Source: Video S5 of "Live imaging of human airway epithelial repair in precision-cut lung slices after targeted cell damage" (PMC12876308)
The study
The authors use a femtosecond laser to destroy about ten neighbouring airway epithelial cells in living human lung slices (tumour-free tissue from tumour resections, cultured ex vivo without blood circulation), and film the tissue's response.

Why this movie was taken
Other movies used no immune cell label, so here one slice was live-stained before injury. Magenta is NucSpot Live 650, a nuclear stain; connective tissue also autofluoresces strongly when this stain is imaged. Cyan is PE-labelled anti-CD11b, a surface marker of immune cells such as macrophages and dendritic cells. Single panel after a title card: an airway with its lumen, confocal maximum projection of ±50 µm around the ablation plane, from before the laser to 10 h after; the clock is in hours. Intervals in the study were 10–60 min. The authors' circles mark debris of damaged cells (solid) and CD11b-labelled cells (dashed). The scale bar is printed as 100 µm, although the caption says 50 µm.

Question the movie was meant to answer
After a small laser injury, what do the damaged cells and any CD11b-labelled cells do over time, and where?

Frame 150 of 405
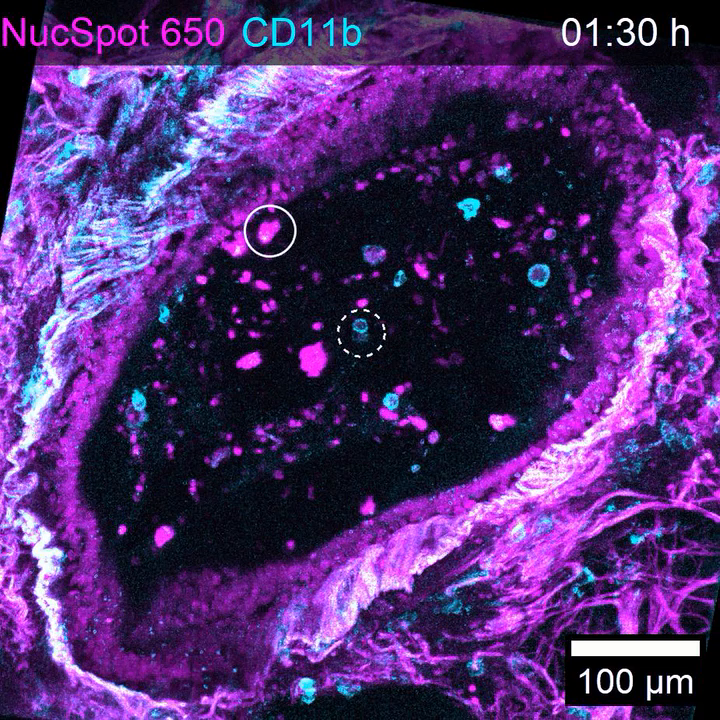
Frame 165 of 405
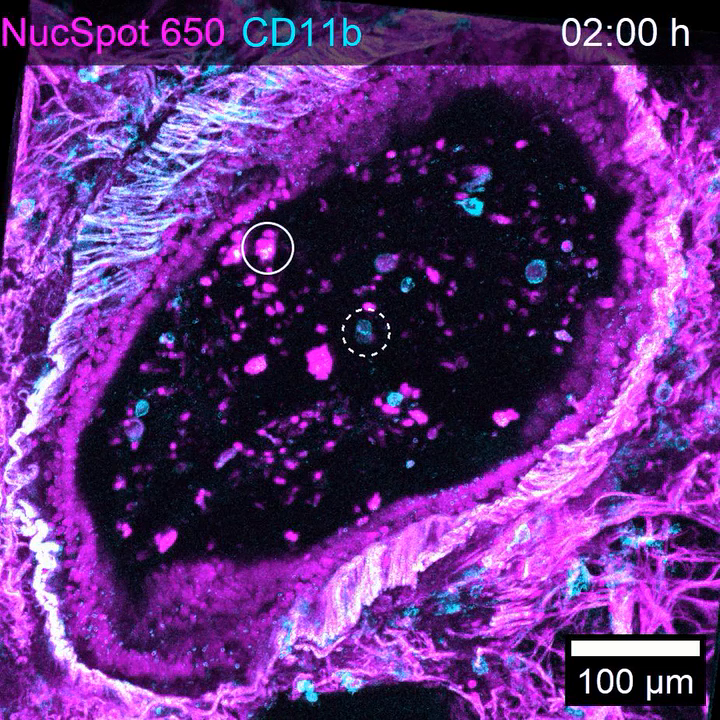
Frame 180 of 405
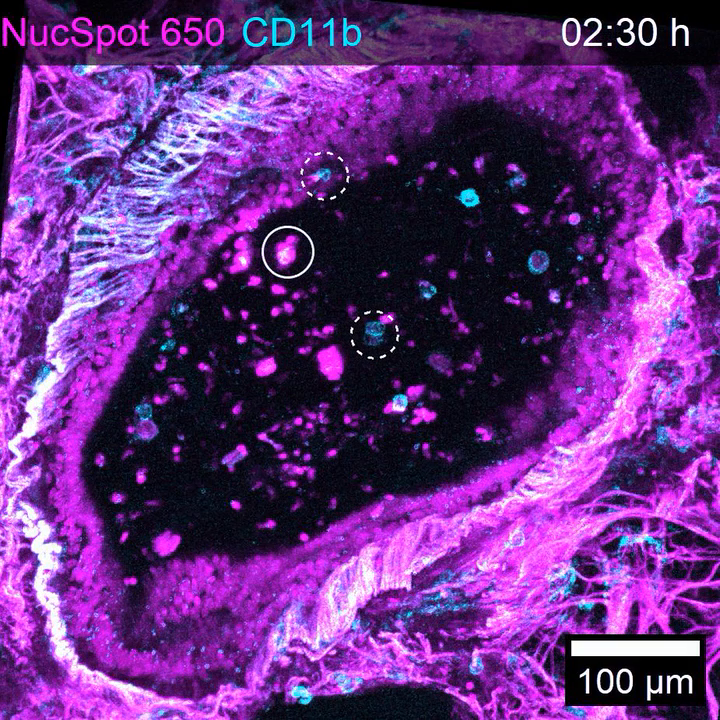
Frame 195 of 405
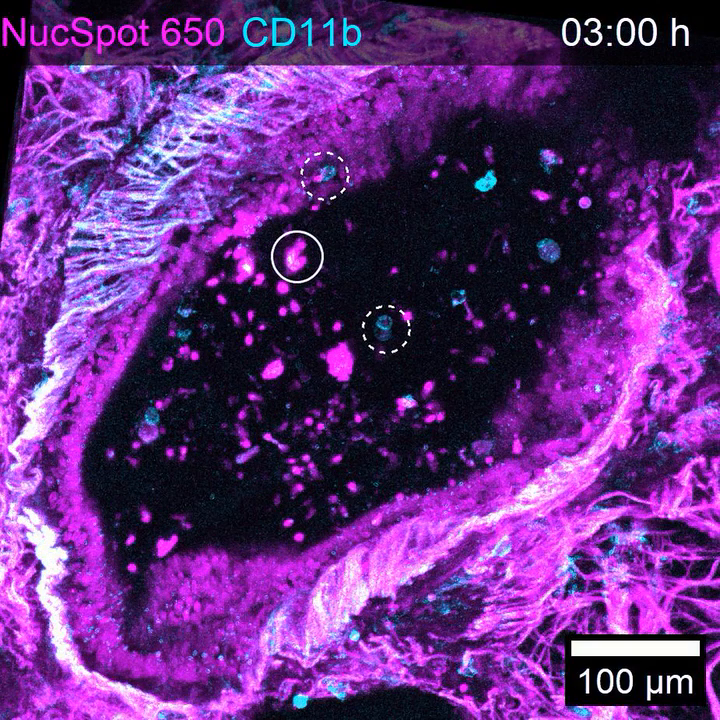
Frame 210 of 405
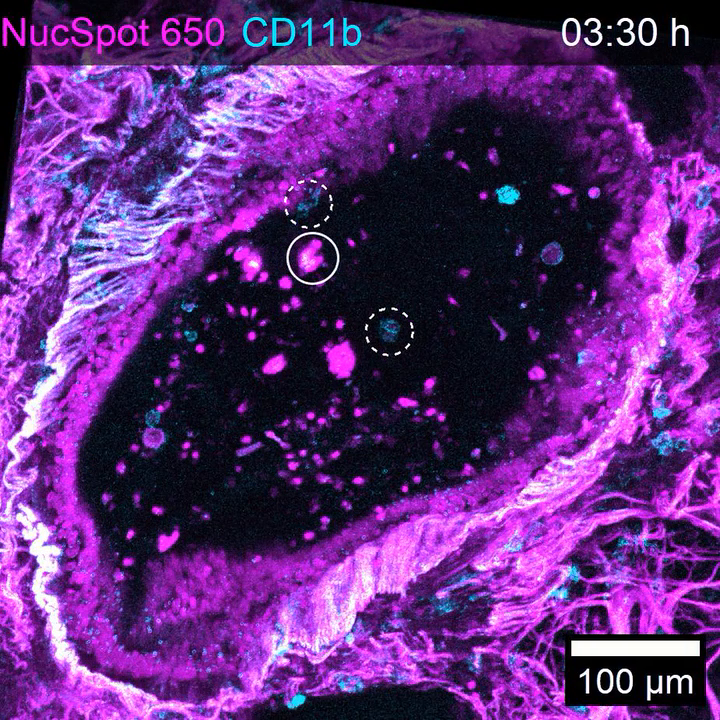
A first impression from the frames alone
The retained bright strip changes from a smooth band to separate rounded bodies hours later: a possible slow second phase of cell loss. Seen: the strip forms a nearly continuous, elongated band by about 2:30-5:30 h (frames 180-270). From about 7:00 h (frames 324-360) it looks beaded, with separate round bodies, and at 10 h (frame 405) it looks shorter and sparser. The notes treat it as simply staying in place. Established: dying epithelial cells round up and condense, and some membrane-damaged cells die with delay. Inference: sublethally damaged cells around the first clump may be rounding before a second, slower shedding. Surviving cells bunching over the wound, or a change of depth, could look similar.

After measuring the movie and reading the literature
Bright wound strip persists; one end separates
In one filmed airway, a row of very bright nuclei stays on the laser-wounded wall until filming ends at ten hours; it does not turn from smooth to beaded, but one pair of nuclei at its end gradually becomes more separate, in line with the slow detachment of damaged cells that the authors already describe.

What cannot be tested comes first: this is one airway, projected, without a viability dye, filmed to 10 h. Whether the strip's cells are dying, or are shed later, is unknown.

A laser wound here leaves clumps of bright nuclei that move off within hours, and a row that stays. The first reader proposed that the row turns from a smooth band into round bodies after about 7 h, hinting at a second wave of cell loss.

The row is absent before the laser and present in 18 of 18 time points from 1.5 h. It starts as individually visible nuclei, then brightens until 21-40% of its pixels saturate. Saturation and projection probably explain the smooth look. Nucleus-sized spots number 13.1 early and 12.9 late, with unchanged contrast; no increase appears at any of four thresholds. The count is a limited test: it falls with smoothing, but synthetic beading raised only contrast. Contrast, the more sensitive measure, was highest at 1.5-2 h, when separate nuclei are plain.

One measurement favours the first reader. After registration, notches on both sides of a two-nucleus body at one end deepen, one from 0.81 to 0.50, and they do so before the view changes at 8.5 h. That body was already distinct at 2 h. Elsewhere some notches fill in and a few deepen slightly. So one body becomes more isolated; the band as a whole does not become beaded. Bright area is unchanged, and occupied length falls by about one nucleus. No large body appears just off the strip at 5-10 h, although one small spot does at 8.5 h, and half-hour sampling could miss a fast departure.

In Video S2, the only other same-dye injury movie, the retained strip is beaded from time 0, lifts late, visibly separates into two groups, and is gone at 24 h. In S3 one dead-cell mass stays attached and later detaches. Uninjured S4 shows no strip, but uses another dye. The authors state that bright damaged cells detach slowly, unfinished at 10 h. Fig. S2 shows this strip without discussing it.

My reading (about 75%, inferred) is that the strip is still-attached damaged cells, granular throughout, with one end beginning to separate: the slow detachment already in the source paper. Against a simple version, the strip becomes bright later here than in S2. Delayed death, bunching of survivors and depth change are not excluded. Seen: persistence, granularity, isolation of one body. Untested: identity, cause and fate.

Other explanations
(a) Delayed rounding/death of sublethally damaged cells before a second shedding phase, about 10%. For: late brightening (25), isolation of one body (36), late lift-off in S2 (21). Against: no rise in bead contrast (24), 0 large bodies shed by 10 h (31). Not excluded: no viability dye.
(b) Surviving neighbours bunching, about 10%. For: the dark patch shrinks by eye (25); the paper shows non-significant rises in cell count near lesions, p 0.10-0.37 (38). Against: strip is much brighter than other epithelium, like damaged cells in S2.
(c) Tilt or depth change only, about 5%. For: sharpness falls, deeper fibres enter (19, 25). Against: notches deepen before 8.5 h (36). Cannot be settled without z-stacks.

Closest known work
Nearest: PMC12876308 (source, opened): retained bright damaged cells that detach slowly over more than 10 h; left as new is only the description of one end body becoming isolated in this one airway. PMC10514509 (passages opened): same laser method in mouse airway organoids; dead cells shed into the lumen within 1 h, damage visible at 4 h; faster, no retained strip in the passages read. PMC7619646 (abstract only): bronchoconstriction drives excess extrusion; a different trigger.

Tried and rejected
Contour objects and solidity gave no consistent beading trend. Automatic edge tracing failed over the dark patch. My first statement that a single gap was the only steady change was too narrow: registered profiles show two flanking notches deepening (and others filling in). With many positions and autocorrelated times, individual p values there are descriptive. S2 edge roughness rises late (about 8-10 to 17-22) but display scaling changes at the same time. Literature searches for secondary death after ablation gave no closer match.

